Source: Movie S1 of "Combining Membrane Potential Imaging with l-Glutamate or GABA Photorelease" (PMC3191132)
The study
The authors combine voltage-sensitive dye imaging of single neurons in mouse brain slices with light-triggered release (uncaging) of glutamate or GABA, and set out protocols and applications.

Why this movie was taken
It is an animation of one experiment on a CA1 hippocampal pyramidal neuron (C57BL/6 mouse, 27–35 days old) filled with the voltage dye JPW1114. A somatic current injection evokes one action potential, first in control, then 15 ms after a 1 ms GABA photorelease; the label at upper left names the condition. Left: apical dendrite (dark, soma side to the left); the colour bar gives fractional fluorescence change (labels 0%, 2%, 4%), which reports membrane potential change but is not calibrated in mV. Lower right: somatic voltage recording, bar 100 mV. Upper right: whole neuron with the imaged area boxed and the caged-GABA pipette, about 200 µm from the soma; scale bar 50 µm. Camera field about 160 µm wide, acquired at 2 kHz. The printed millisecond clock reads 1 in the first frame (control) and 9 in the last (GABA).

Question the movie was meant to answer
Does local GABA release alter the dendritic voltage signal accompanying a somatic action potential, and if so where along the dendrite?

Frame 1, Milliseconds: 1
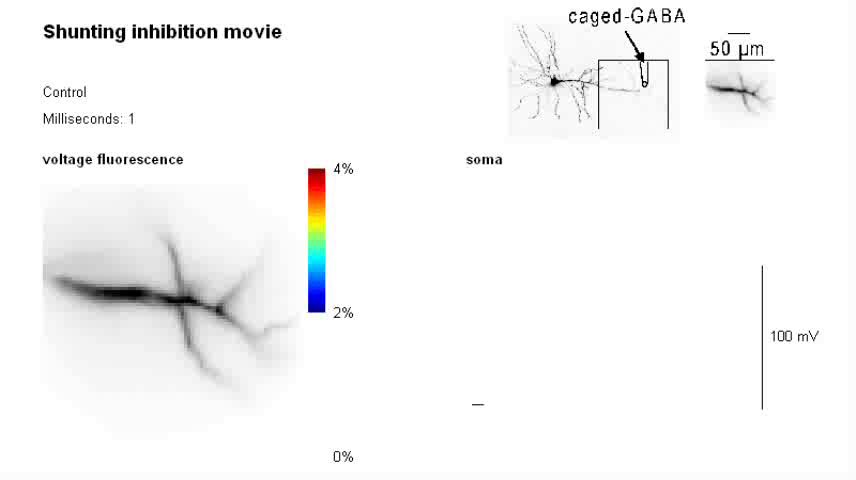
A CA1 pyramidal neuron collects synaptic input on its apical dendrite and normally fires from the axon initial segment, close to the soma. From there the spike also travels back into the dendrite, where, as known from other work, sodium channels support it while A-type potassium channels and current loss into branches weaken it with distance. That returning depolarization tells dendritic synapses that the cell has fired.

The imaged stretch is a thick trunk that gives off two side branches and then forks into thin distal processes; JPW1114 in its membrane reports voltage change. The caged-GABA pipette sits beside the distal part, about 200 µm from the soma. GABA released there should open GABA-A receptors, whose chloride conductance lowers local membrane resistance. Such a shunt could drain the current carrying the spike outward even if it barely shifts resting voltage, and its effect should be strongest near the release site.

In this control run the neuron is still at rest or close to it: the somatic recording has only a short flat baseline, and no part of the dendrite carries a coded signal. Because the colour scale starts at 2%, smaller depolarizations would go unseen. The dark dendrite shows dye filling, and so anatomy, not voltage.

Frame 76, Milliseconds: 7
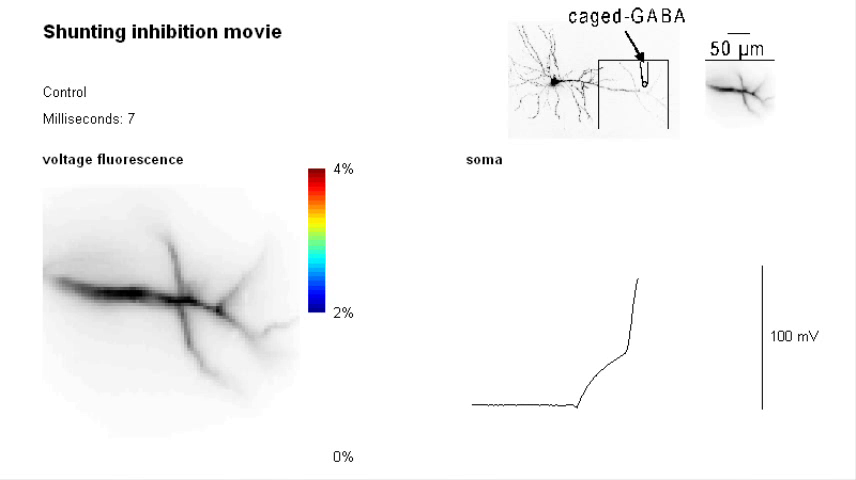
The injected current has driven the soma to threshold, and the neuron is now in the upstroke of its action potential. Current first charges the membrane: the somatic voltage leaves its flat baseline at about 4.1 ms of trace time (the printed clock rounds up and already reads 5) and climbs about 36 mV over roughly 2 ms, slowing as it goes, probably because charge leaks through open channels and spreads into the dendrites. Some of this climb could be voltage drop across the recording pipette. A sharp kink then gives way to a rise of about 50 mV in half a millisecond, a speed that points to voltage-gated sodium channels opening regeneratively, probably first in the axon initial segment.

The imaged dendrite still shows no coded signal, so neither the subthreshold charging nor the early spike has produced a 2% change there. The backpropagating spike has probably not yet built up this far out, while the slower depolarization may be present but below the display cutoff.

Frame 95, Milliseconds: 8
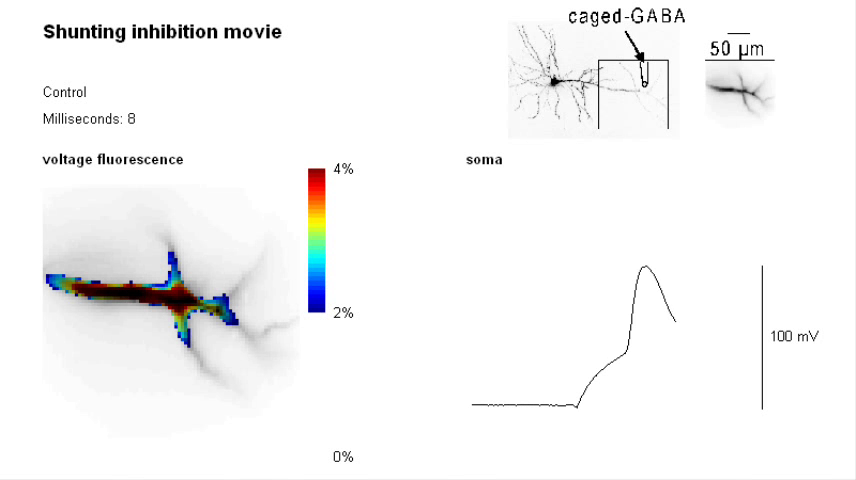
The action potential has now invaded the apical dendrite, so this control run shows the backpropagating spike. The soma peaks about 95-100 mV above baseline and has fallen by nearly 40 mV, probably through sodium-channel inactivation and potassium-channel opening. JPW1114 barely passes 2% in the proximal trunk just after that peak; about half a millisecond later the trunk is at or near the 4% ceiling as far as the side branches. The dendrite depolarizing while the soma repolarizes fits a spike travelling outward, probably regenerated by dendritic sodium channels. At 2 kHz the trunk rises almost within one sample, so its speed cannot be measured.

The signal drops to 2-3% along the side branches and around the fork, while the thin processes beyond stay mostly below cutoff. Current loss there or later arrival could explain this, but so could background light diluting the fractional signal, as probably happens at the dim somatic end of the trunk. The fork lies near the GABA pipette, making it the key place to compare.

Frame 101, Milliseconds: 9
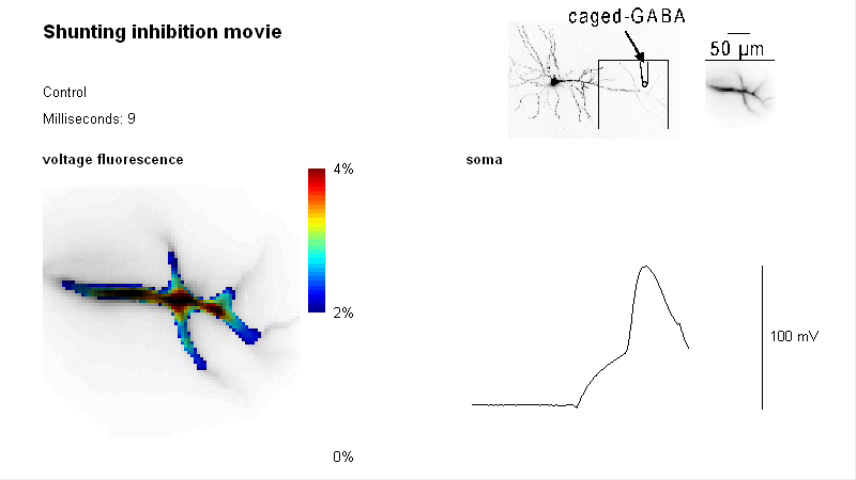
The backpropagating spike is now moving out of the proximal trunk and into the finer dendrite. JPW1114 signal has fallen along the somatic side of the trunk, stays near the 4% ceiling at the side-branch junction, and has risen to about that level just before the fork. It has also spread further into the lower side branch and the lower distal process. Proximal membrane repolarizing while distal membrane still depolarizes shows outward travel, so the weak signal at the fork in my last note was at least partly late arrival.

The soma has dropped about another 20 mV, to roughly 40 mV above baseline. The small notch in its fall is probably the end of the current pulse. The dendrite's later peak probably reflects conduction delay plus local sodium current.

Signal still fades to about 2% toward the branch tips, through real attenuation, background dilution, or both. The strong response near the fork is the control benchmark for the GABA run.

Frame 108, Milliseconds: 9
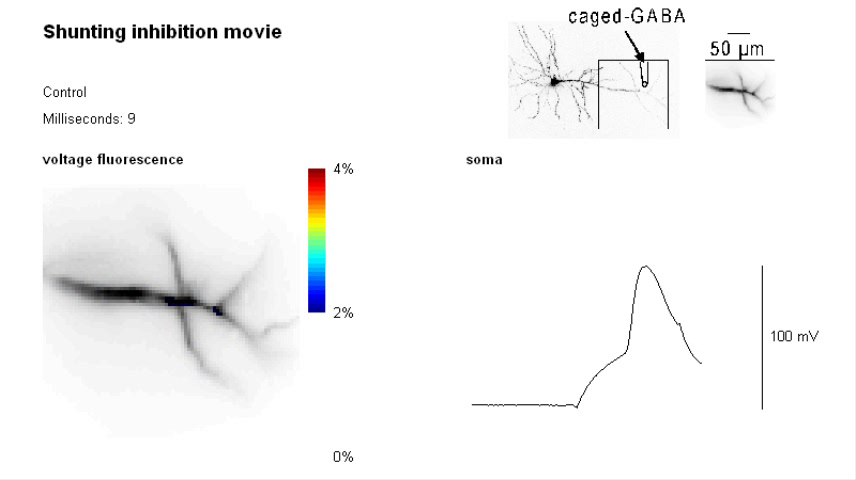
The backpropagating spike is now ending in the dendrite, where membrane near the 4% ceiling half a millisecond ago has repolarized to about 2% or less. JPW1114 signal survives only in small patches at the side-branch junction and the fork, just at the cutoff. These sites had the strongest signal a sample earlier, so their lasting longest fits a late distal peak but may partly reflect larger amplitude. The branches and distal processes drop out as well, so the wave seems to have finished there without visibly reaching further out.

So fast a fall suggests potassium channels, probably including A-type channels, which are known to increase along CA1 apical dendrites and to limit backpropagation (PMC3200351), with sodium-channel inactivation and current spread helping. The dendrite need not be at rest, because 2% is about half the peak signal.

The soma, meanwhile, falls only about 10 mV and its decay is flattening near 30 mV above baseline. Charge flowing back from the still partly depolarized dendrites could slow it, as in an afterdepolarization, but so could charge left by the injected current, which had already lifted the soma about 36 mV before the spike.

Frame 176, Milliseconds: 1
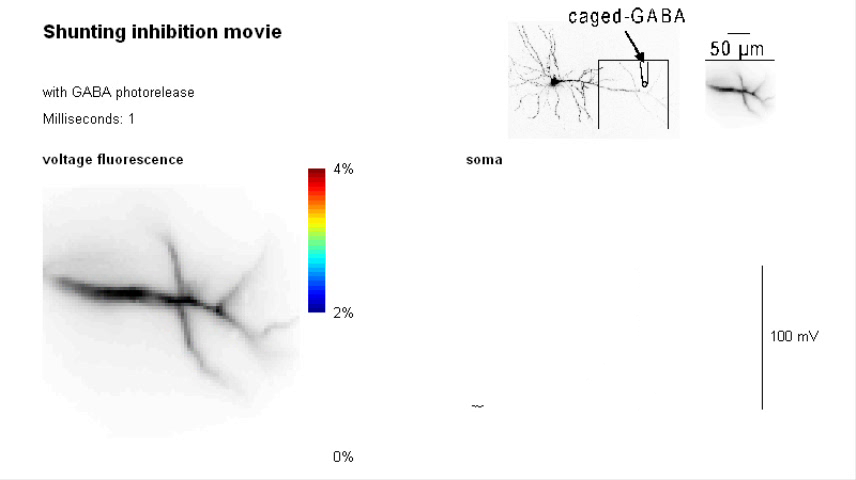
The control spike is over as far as this display can show. By clock 10 the last JPW1114 patches at the side-branch junction and fork had dropped below 2%, while the soma lost only about 7 mV more and levelled off near 22 mV above baseline. That slow tail fits an afterdepolarization, charge remaining from the current injection, or both.

A new trial now begins in the same neuron, with GABA already released if the spike comes at about the same clock time as in control. The light pulse would then have ended several milliseconds before the clock started, and GABA-A receptors near the pipette are probably open, since their currents typically last tens of milliseconds. The dendrite nevertheless shows no coded signal. The short somatic trace is flat, plotted about 1 mV below the control baseline, which could be a slight hyperpolarization spreading from open chloride channels or simply drift between trials. So small a shift does not argue against a shunt: chloride current is small when its reversal potential lies near rest, and a dendritic hyperpolarization would not register on this scale. The test comes when the spike arrives.

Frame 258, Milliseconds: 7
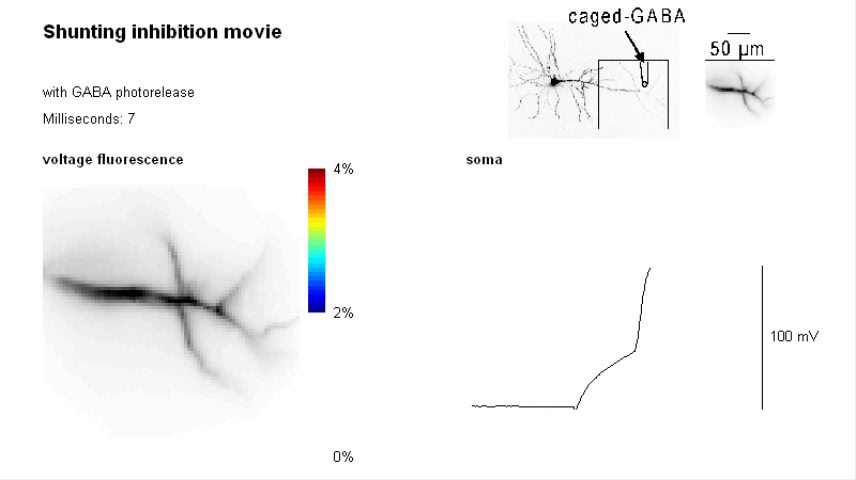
The soma fires again after GABA photorelease, with a spike of nearly the same size and shape as the control but about 0.3 ms later. Charging starts at the same time, about 4.1 ms, from a baseline 1-1.5 mV lower, and by 5.9 ms it lags control by about 2.4 mV. After about 38 mV of charging over a little more than 2 ms, the trace breaks sharply upward at almost the same plotted voltage as before and gains nearly 60 mV in about 0.6 ms, slowing as it nears the control peak. Opening of sodium channels probably drives this upstroke, and the slowing as the peak nears is probably the start of their inactivation plus potassium-channel opening.

The similar firing level and spike height suggest that any GABA-A conductance around 200 µm away drains little current from the soma and initial segment. The small delay fits slightly lower resting voltage and slower charging, whether from GABA or from trial-to-trial variation. The dendrite is therefore about to receive a comparable spike, which makes the comparison fair once times are counted from the somatic peak.

JPW1114 still shows no coded signal in the dendrite. In control the trunk crossed 2% only about 0.7 ms after the somatic peak, so this silence is not yet evidence of inhibition.

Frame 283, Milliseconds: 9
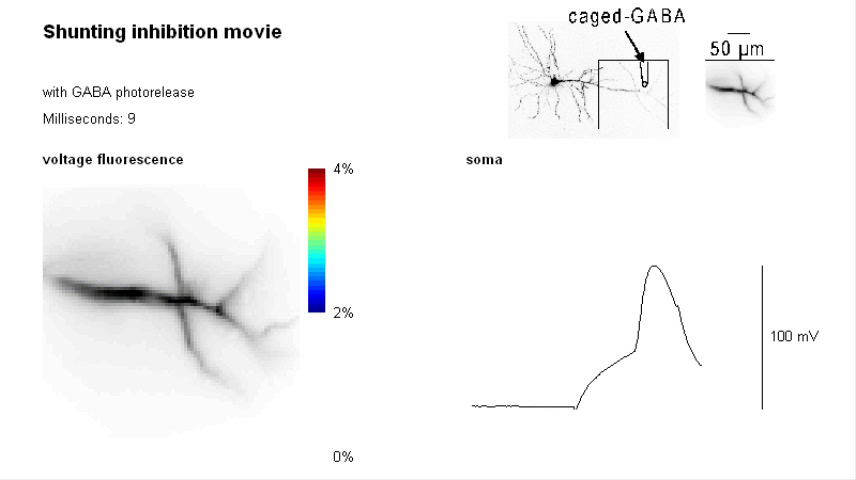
GABA has weakened the backpropagating spike in the distal dendrite while leaving the somatic spike nearly intact. The soma peaks about 98 mV above baseline and falls to about 29 mV, close to control. JPW1114 first passes 2% in the proximal trunk about 0.9 ms after that peak, much as before. But when the soma has fallen to about 43 mV, signal of about 3% is confined to the thick proximal trunk, dropping to just over 2% some 20 µm before the side-branch junction. The fork and branches stay below cutoff, whereas in control at a similar somatic voltage the junction and fork were near 4%. Half a millisecond later even the faint patches that lingered in control are missing.

The proximal trunk also never nears the 4% it reached in control. Part of that could be sampling, because the brief trunk peak may fall between two camera frames, but it hints that the effect reaches somaward of the pipette.

Open GABA-A channels near the pipette probably divert the axial current that would charge this membrane, so fewer sodium channels open and the spike is no longer boosted. In models of pyramidal cells, a strong enough local shunt bars the spike from the dendrite beyond it (PMC4803338). Hyperpolarization could contribute. The distal spike may be reduced rather than abolished, since anything below 2% is hidden, and repeat trials would be needed to exclude variability.

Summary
This CA1 neuron fires near its soma and sends the spike back into its apical dendrite, probably with help from dendritic sodium channels. In control, the soma rests until about 4.1 ms (the printed clock rounds up to 5), charges by about 36 mV, then fires, peaking about 96 mV above baseline at 6.8 ms (clock 7). JPW1114 first passes 2% in the proximal trunk about 0.7 ms after that peak. The trunk is near 4% about 1.2 ms after the peak (clock 8). Half a millisecond later, signal at the side-branch junction and just before the fork is strong while the proximal trunk repolarizes. Within clock 9 this falls to patches near 2%, and by clock 10 they too are below cutoff.

After GABA photorelease, the soma fires a similar spike about 0.3 ms later. The proximal trunk now reaches only about 3%, and signal drops to just over 2% before and at the junction, with the fork and branches below cutoff. Open GABA-A channels probably drain the current that would charge the distal membrane.

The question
Yes, in this pair of trials GABA reduces the dendritic spike signal, most clearly from the side-branch junction to the fork, the stretch beside the pipette. The movie answers partly. The best evidence is the clock 8-9 control frames, with the junction near 4% in both and the fork near 4% in the later one, against the GABA frame about 1.3 ms after the somatic peak, where only the proximal trunk reaches about 3%. The somatic delay does not explain this, because control signal is strong both earlier (1.2 ms) and later (1.7 ms) after its peak. The proximal trunk also looks weaker, but 2 kHz sampling may have missed its peak. The 2% cutoff and 4% ceiling hide the true size of the reduction, repeats are not shown, and shunting is not separated from hyperpolarization.

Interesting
First, the somatic spike comes about 0.3 ms later with GABA, although charging starts at the same time. The soma begins 1-1.5 mV lower, lags by about 2.4 mV near threshold, and fires at almost the same plotted voltage, so a slightly lower start and slower charging could account for the delay. I am unsure whether GABA causes this, since baseline and timing could drift this much between trials. Interleaved repeats with and without light, and with gabazine, would test it.

Second, the soma falls to about 28 mV within 1.9 ms of its peak with GABA, against about 2.2 ms in control, and ends at about 20 mV rather than 22 mV. A weaker dendritic spike may return less charge, shrinking an afterdepolarization. My confidence is low to moderate: a notch at 8.0 ms in both runs, about 4 ms after charging starts, probably marks the end of the current pulse, which therefore comes sooner after the delayed peak and could speed the fall by itself. A briefer pulse ending before the spike would separate these.

Third, with GABA the signal steps down over about 10 µm of trunk, some 20 µm before the junction and about 40 µm from the pipette, where control shows no such step. Regenerative boosting may fail there; in models a strong shunt blocks the spike in an all-or-none way (PMC4803338). GABA spread or receptor density could also set this boundary: in rat CA1, GABA-A currents are about twice as large at branch points of the apical trunk (PMC3143187). In the same study GABA uncaged on oblique dendrites after the spike reduced calcium signals within 20 µm, apparently without stopping propagation, so timing and dose probably matter. Confidence is moderate. Moving the pipette, grading the light dose and partly blocking dendritic sodium channels would distinguish them.

